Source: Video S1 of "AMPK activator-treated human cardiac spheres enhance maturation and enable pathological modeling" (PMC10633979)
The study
The authors turn human induced pluripotent stem cells into heart muscle cells, gather them into three-dimensional clusters called cardiac spheres on differentiation day 5, and test how drugs that activate the energy-sensing kinase AMPK, added from day 14, affect the cells' metabolism, structure and function.

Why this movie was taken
It is part of the basic description of the sphere cultures. It is a single-panel, greyscale transmitted-light view of many spheres in one field, with no fluorescent marker; dark rounded bodies are spheres, and the paler grey between them is medium. The supplement labels it Day 7, without making clear here whether that means day 7 of differentiation or of treatment. Drug treatment, if any, is not stated, nor is which of the two stem cell lines (IMR90 or SCVI-273) was used. The file has 147 frames; the frame interval and scale are not given, and no clock or scale bar is visible in the frames seen.

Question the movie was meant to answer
What activity, if any, do the spheres show over the recording, and is it alike across the field?

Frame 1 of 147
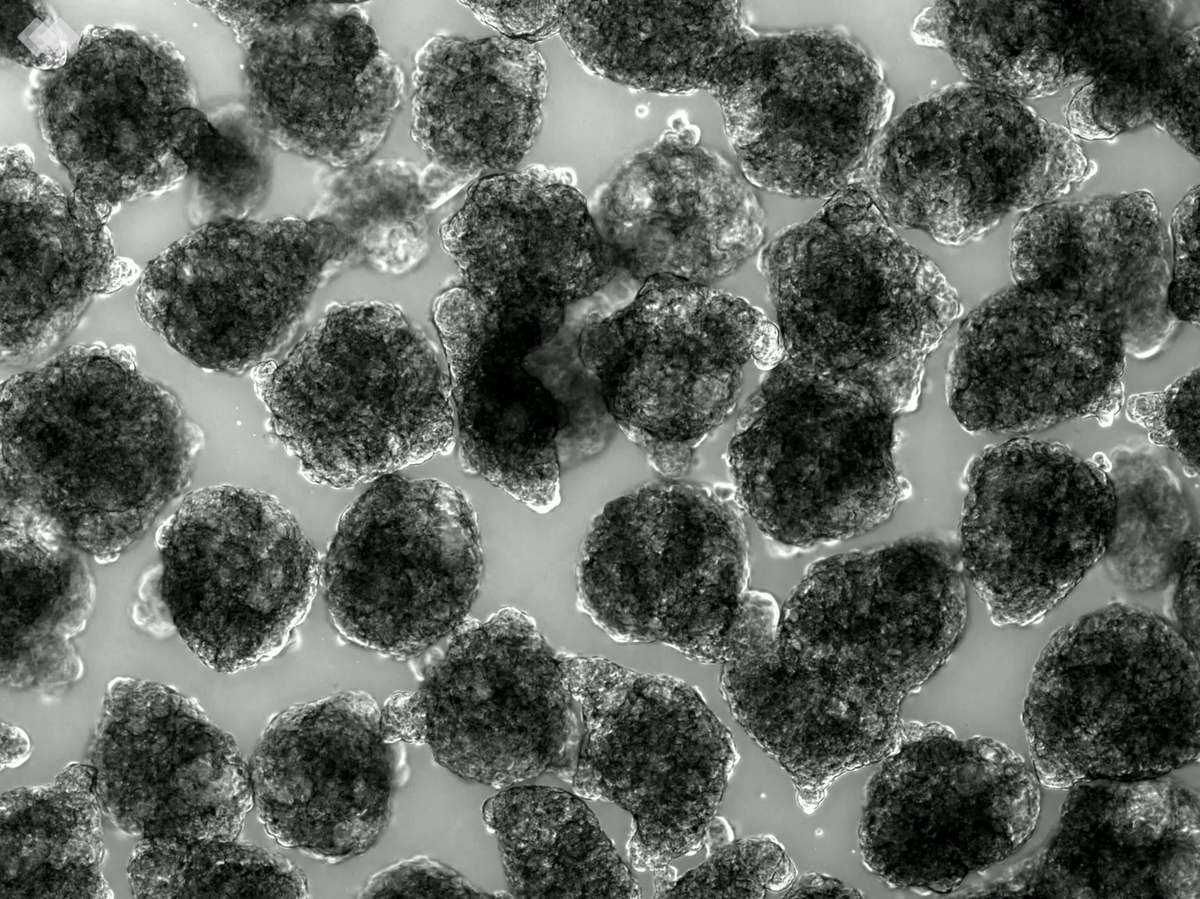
Each cardiac sphere is a compact aggregate of cells derived from human pluripotent stem cells, held together by cadherin junctions and at least partly committed to the heart muscle fate. In cultures like this, young cardiomyocytes assemble sarcomeres and begin firing spontaneously: pacemaker-like depolarisation opens calcium channels, the sarcoplasmic reticulum adds more calcium, and the myofilaments shorten. Gap junctions pass the impulse between neighbours, so a well-coupled sphere should twitch as one body, whereas separate spheres need not share a rhythm unless they have fused or touch closely enough to couple. The recording asks whether these spheres contract, and whether they all do so alike.

At this moment the cells are densely packed, thick enough to block most transmitted light in the sphere cores. Most spheres are rounded, but several have broad contacts or merged, lobed outlines, suggesting that aggregates are fusing, although some overlaps are simply spheres lying at different depths. Small bright, rounded cells bud from many margins; they are probably loosely attached or being shed, and some may be dying. Little debris floats between spheres, consistent with a largely intact culture. A single still cannot reveal contraction, cell identity or drug treatment. Nor can it show which spheres are resting and which are in mid-beat, so no sphere's shape here can yet be taken as its relaxed shape.

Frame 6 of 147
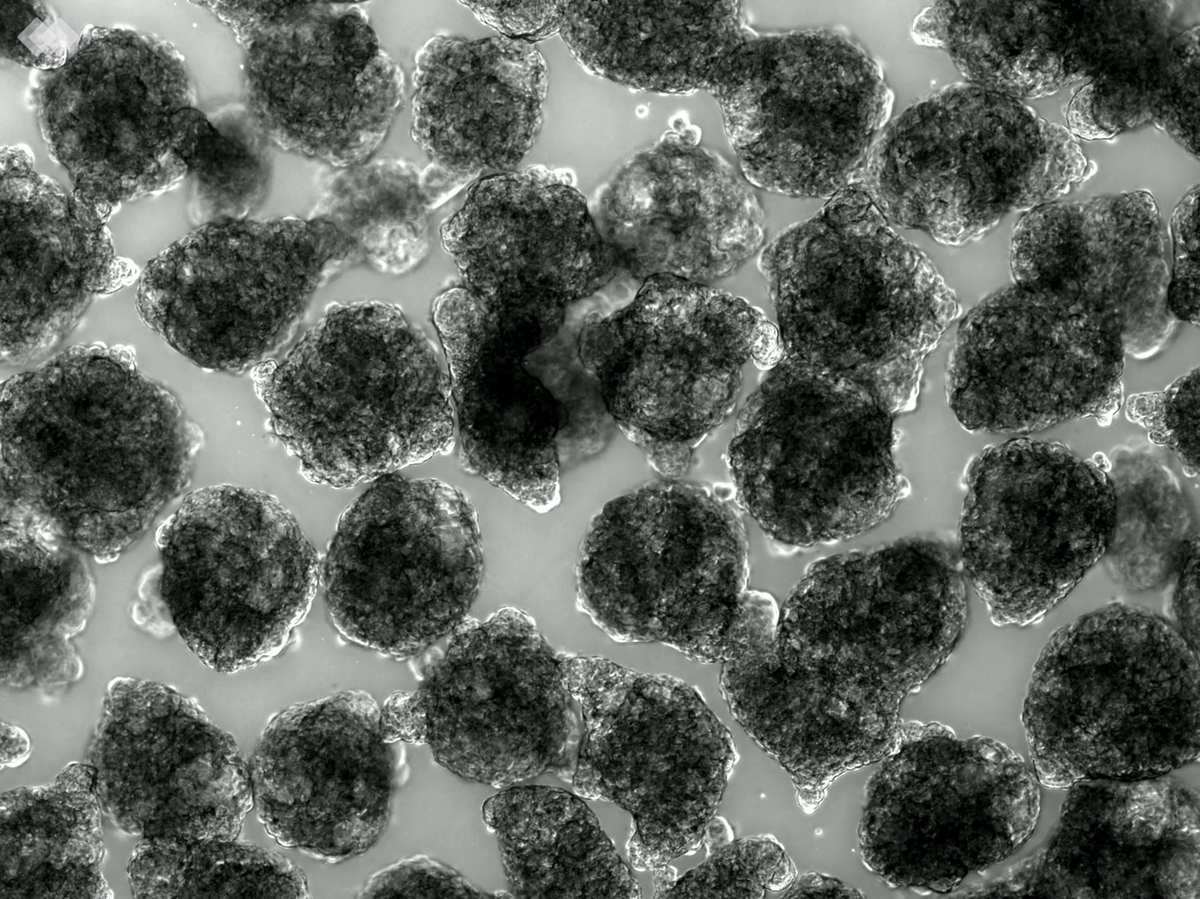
The joined pair of spheres right of centre relaxes as the movie opens. Both partners change together over the first three or four frames and then settle: the cell texture shifts back, and the upper partner's free tip, which had bulged outward, recoils toward the body. Most of the change comes at once and the rest follows more slowly, as expected when cytosolic calcium is cleared, the myofilaments let go and stretched junctions and cells recoil. The large lobed aggregate beside the pair settles over the same frames, so it too had probably been in mid-beat.

Other spheres twitch briefly at their own moments. Several along the lower side shift near frame 3, a large sphere at the far edge of the field near frame 5, and another sphere at frame 6. Each change stays within one body while the medium and neighbouring spheres hold still, which argues against stage drift or refocusing. These are probably spontaneous contractions of coupled cardiomyocytes, and they do not come in step. No sphere has yet been followed through a repeated beat, so rhythm cannot be judged.

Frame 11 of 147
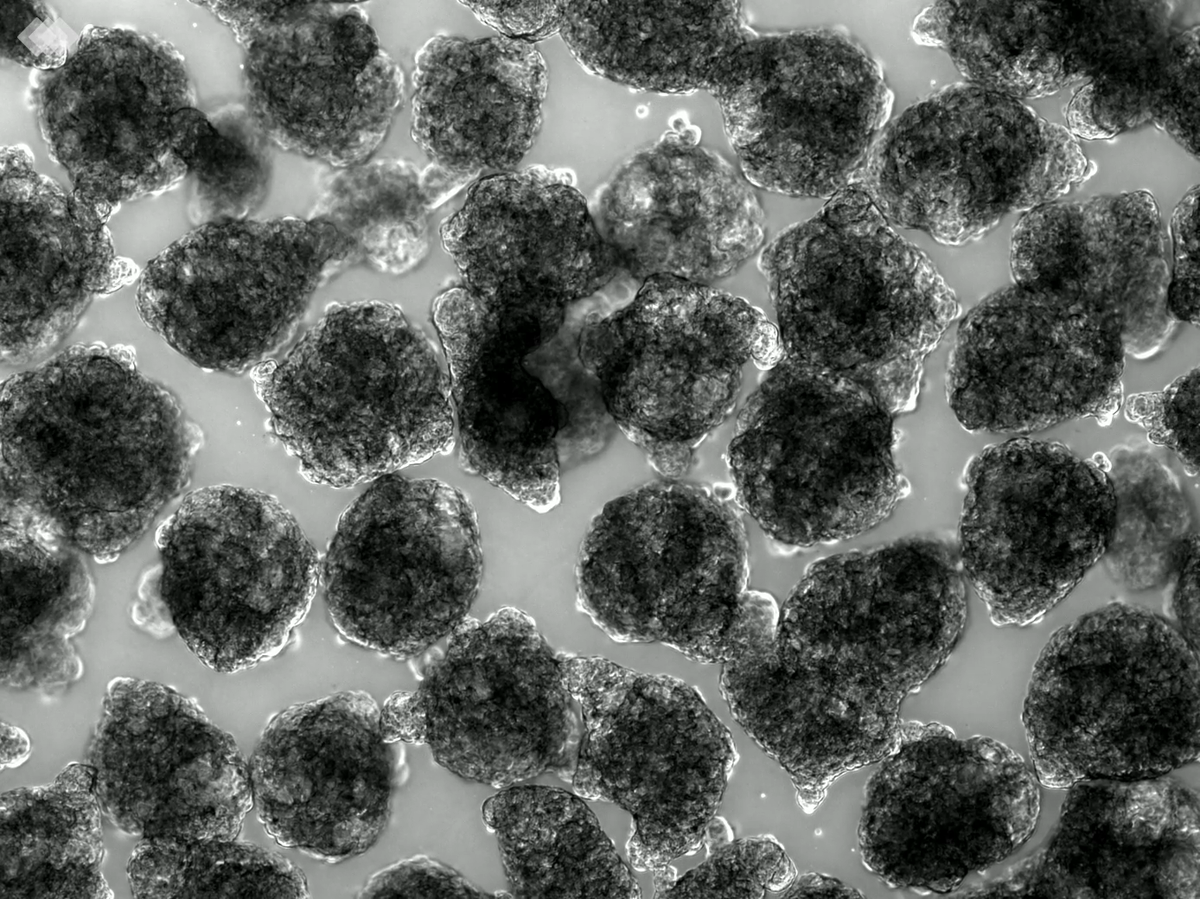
The spheres are active in turn, while the joined pair right of centre rests. Two spheres below the pair twitch near frame 7; a fused pair near the lower middle follows at 8 to 9; the lobed fused aggregate and two touching spheres at the far side of the field move at 9; and a small sphere at the near edge moves at 11. Each deforms for only one or two frames and then returns toward its earlier texture, which fits a calcium transient that switches the myofilaments on briefly. The largest shifts are only about one per cent of a sphere's diameter, so a beat shows mainly as a change in texture rather than a shrinking outline.

Touching spheres tend to move together, whereas separated ones move at different moments. This is what local pacemakers and coupling across tissue contacts would produce, although a passive pull by a neighbour would look similar. The joined pair holds one shape throughout, so in this sphere pair the relaxed state lasts longer than the contraction.

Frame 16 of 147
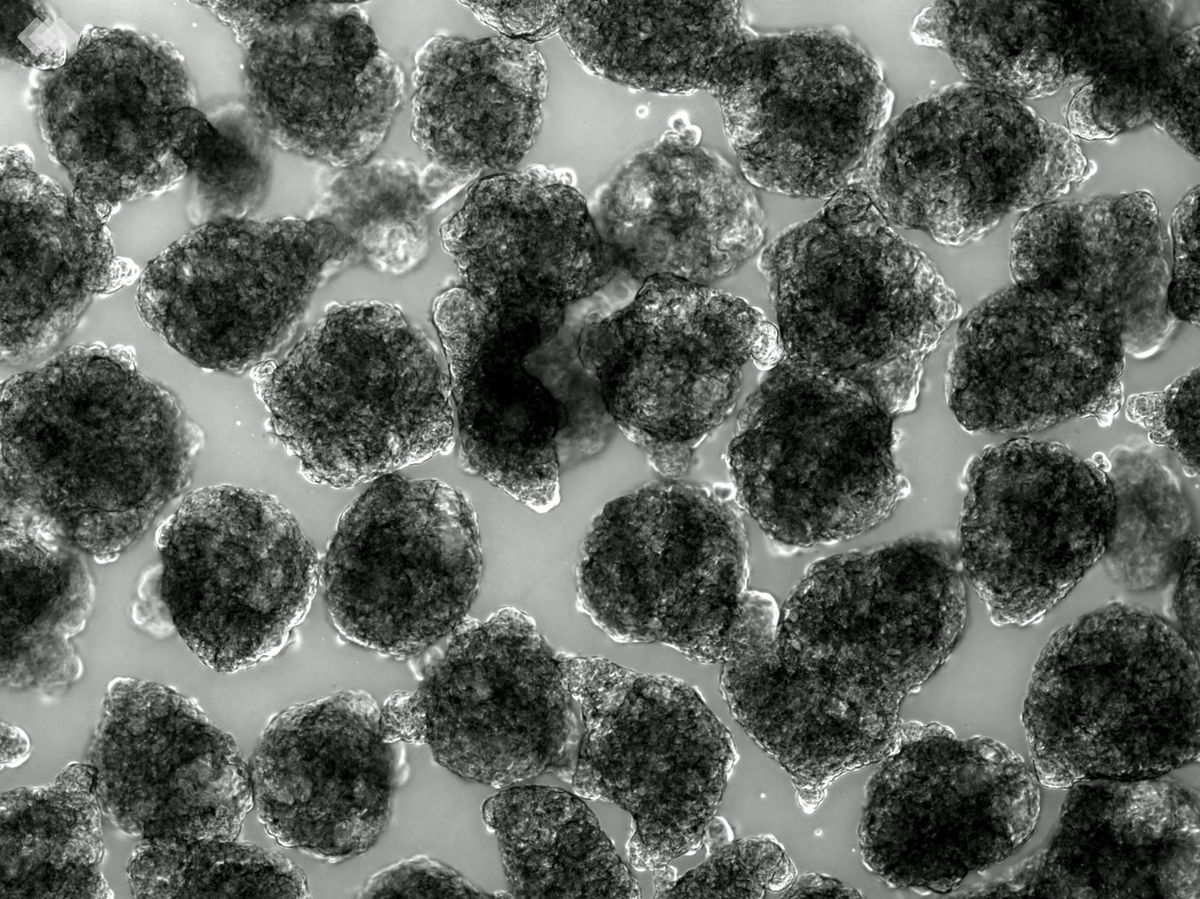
The joined pair right of centre stays relaxed, while several other spheres complete brief twitches. Two touching spheres near the upper side move together at frame 12, a neighbour at 12 to 13, another sphere on the far side at 13, and two near the lower side at 15. Two of these last three had not moved with the pair's relaxation at the start, so nothing suggests one signal driving the whole field. The lobed aggregate beside the pair contracts again at frame 16, 15 frames after it was last seen in that shape, and both of its lobes move at once.

That return makes spontaneous beating more likely than settling, since compaction or fusion would not bring back the same deformation. Both lobes acting together suggests that the impulse, or at least the force, crosses the tissue joining them. The upper and lower partners of the joined pair keep still through this, though the lobed aggregate lies close by, so a narrow gap of medium is enough to separate their activity. Surface buds and contacts persist, so the beats are not visibly tearing or remodelling the aggregates.

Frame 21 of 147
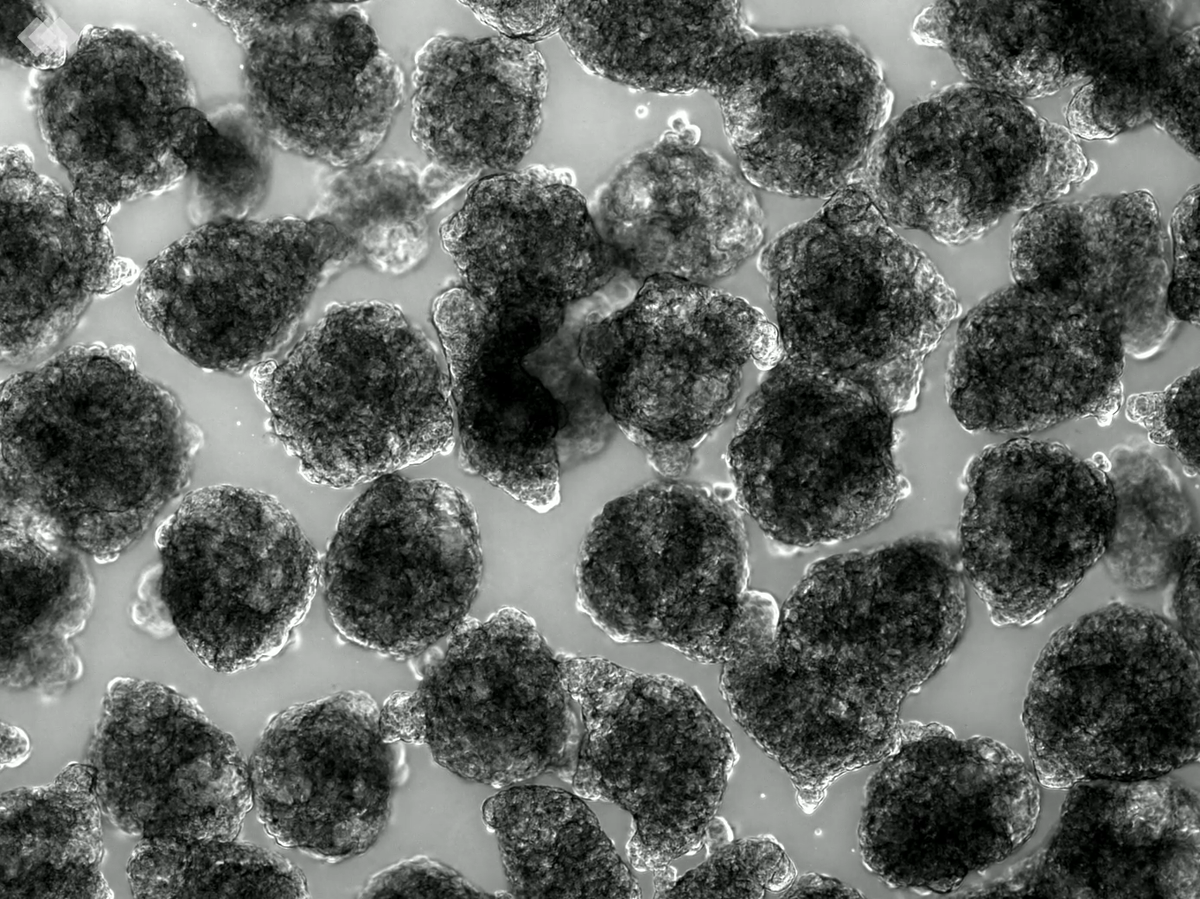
The joined pair right of centre beats at frame 20, deforming into nearly the shape it had at frame 1. Both partners move in the same frame, the upper about three-quarters as far as the lower, so the broad contact passes either the impulse or the pull. The cells of the lower partner shear past one another, and the upper partner's free tip bulges outward by about one per cent of its width. A sphere of nearly constant volume must bulge somewhere when its muscle cells shorten, so an outward tip does not count against contraction. By frame 21 the pair is already recoiling.

Elsewhere, a sphere and a small dark body overlapping it move together at frame 18, and another separate sphere twitches in the same frame. The lobed aggregate, which beat at 16, has relaxed before the pair fires. Adjacent aggregates therefore keep separate timing, as expected if each has its own pacemaker cells and no conducting bridge joins them.

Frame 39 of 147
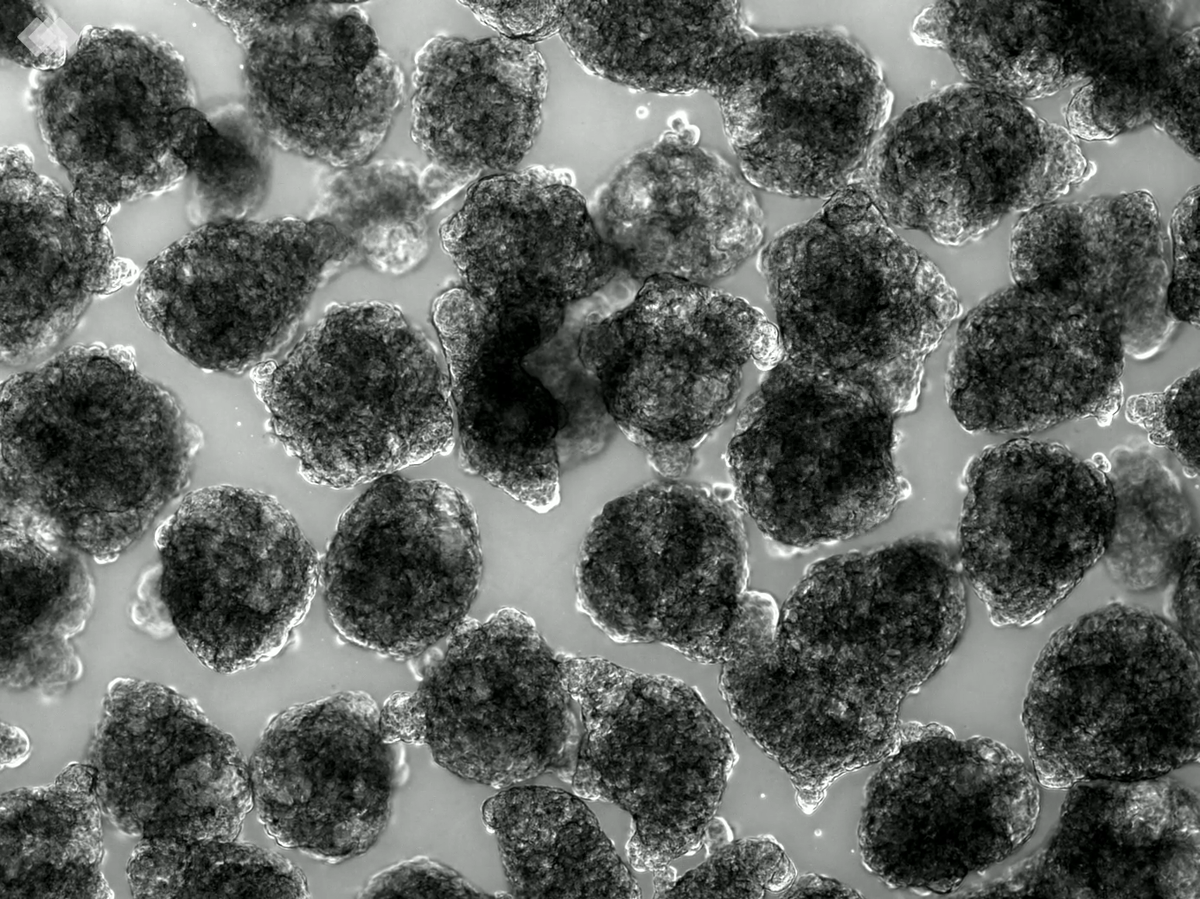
The joined pair right of centre recoils, rests for about a dozen frames, and then fires again, starting at frame 38 and peaking at 39. The 19-frame gap matches the one before it, so this tissue is beating spontaneously and regularly. The upper and lower partners peak together again, as one coupled unit would, with the tip of the upper partner pushed outward while the lower partner's cells shear.

Most other spheres also repeat, each at its own interval. The lobed aggregate beats once, at 32, 16 frames after its last beat. The fused pair near the lower middle beats at 21 to 22 and again at 35 to 36, its left partner one frame ahead. Two touching spheres at the far side beat together at 27, 18 frames after the last time, and the small sphere at the near edge at 31, after 20. Rhythms this regular but different point to an independent pacemaker in each aggregate rather than to a shared trigger, stage movement or a fluid current, which would act everywhere at once.

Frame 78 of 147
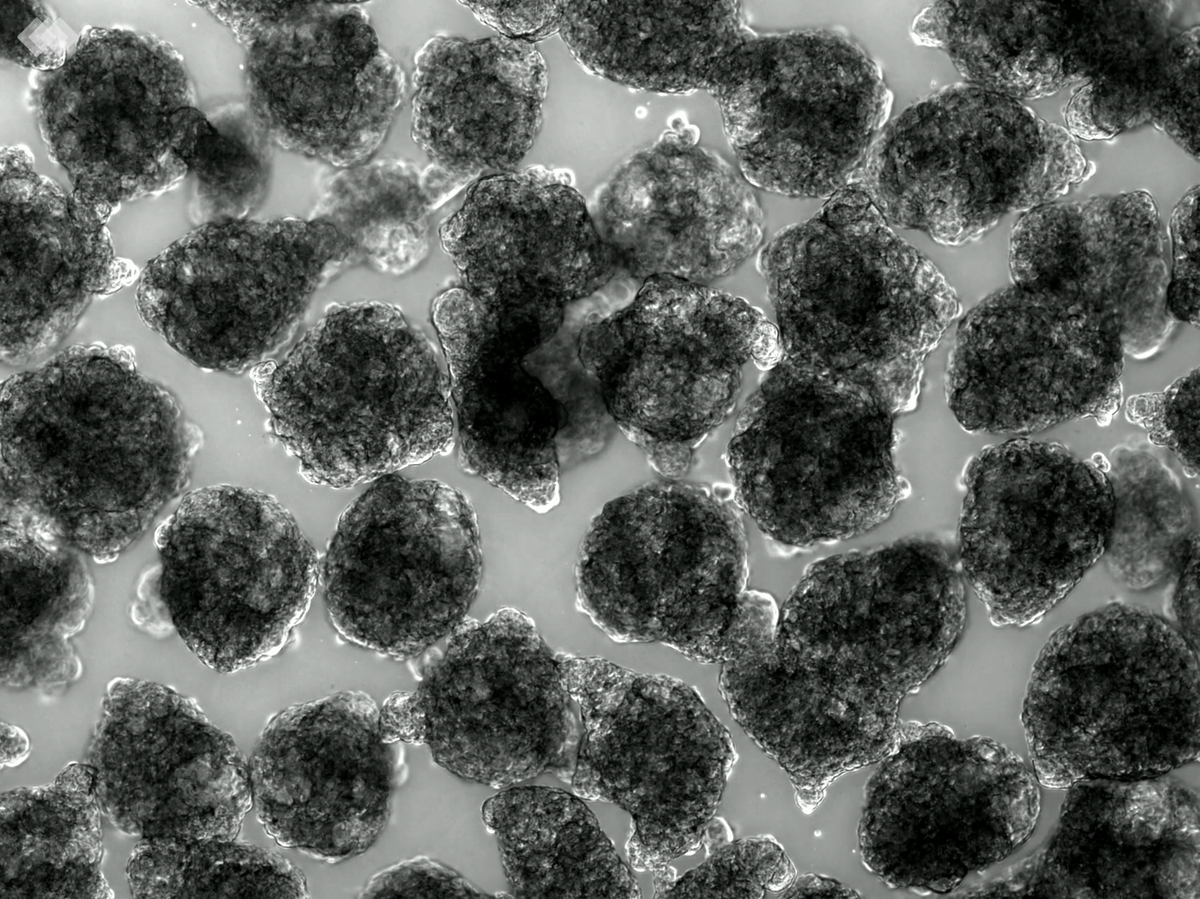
The joined pair right of centre completes further cycles: it relaxes by about frame 43, beats at 58, rests, and is caught contracting again at 78. The intervals are 19 and 20 frames, and both partners take part each time. Strong deformation lasts one or two frames and recoil about four more, so most of each cycle is rest. This fits a brief calcium transient followed by pumping of calcium back into the sarcoplasmic reticulum and out of the cells, though no reporter shows calcium here.

The rest of the field is beating too, but not in step. The lobed aggregate beats at 48 and 64 to 65, two touching spheres at the far side at 45 and 63, the small edge sphere at 51 and 72, and a sphere near the lower side about every 12 frames. Intervals differ nearly twofold between aggregates, whereas touching or fused partners usually keep the same one. Spheres in this dish therefore probably differ in how fast their pacemaker cells depolarise. Contacts and buds return to place after each beat, as expected of elastic recoil.

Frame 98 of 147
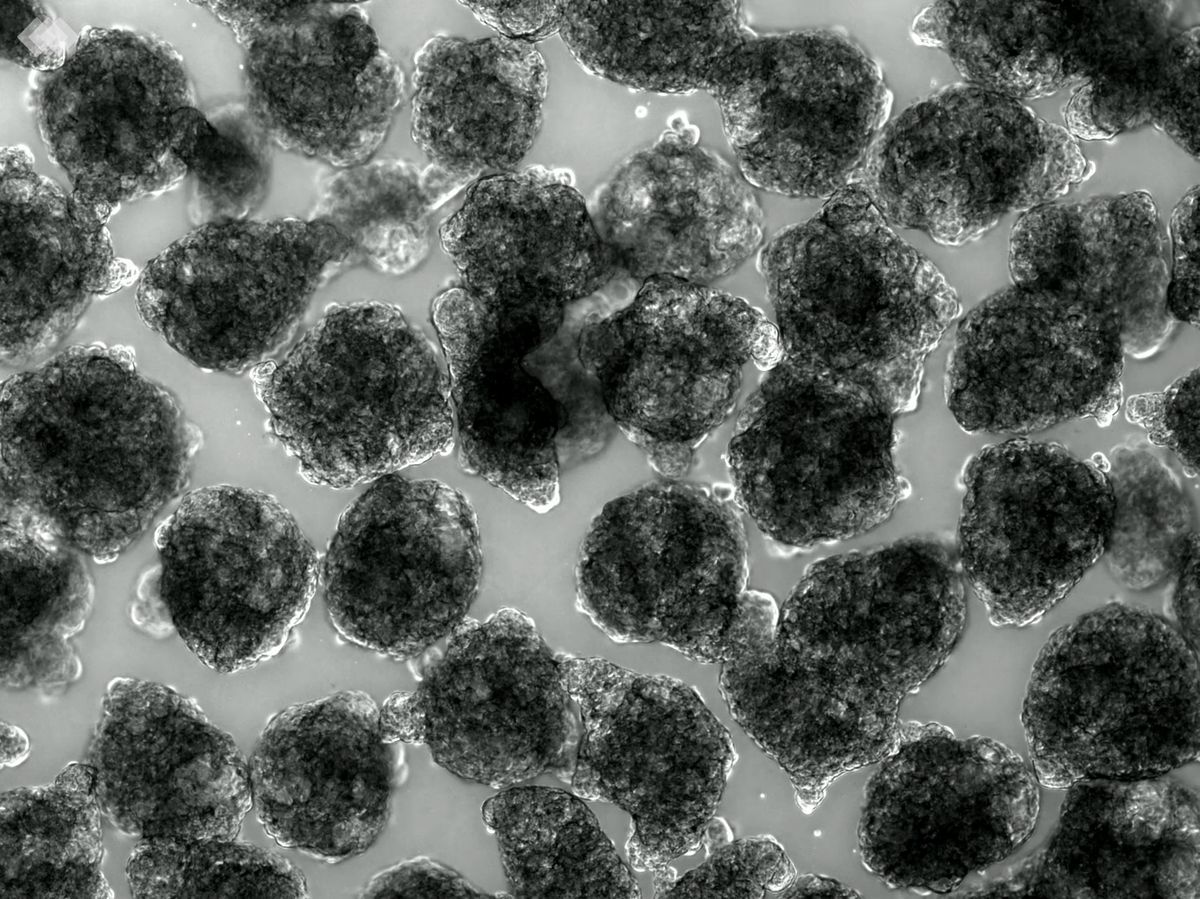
The joined pair right of centre relaxes from its beat at frame 78, rests from about 83, and contracts again at 98, exactly one 20-frame cycle later. Its shape at the two ends of the interval looks alike because both catch the same phase of the beat, while the shape between is relaxed. Each contraction is thus undone by recoil, with no build-up of compaction or fusion.

The lobed aggregate beats at 81, while the pair is relaxing, and again at 98, in the same frame as the pair. This is most likely a coincidence of two independent rhythms, since their intervals are 17 and 20 frames and the previous beats were three frames apart. Chance alignment of this kind could pass for synchrony if only one beat were seen. Two other spheres also contract at 97 to 98, one of them across the field. The touching spheres at the far side beat at 82, and the fused pair near the lower middle at 89 to 90, so activity remains spread over the field rather than confined to one sphere.

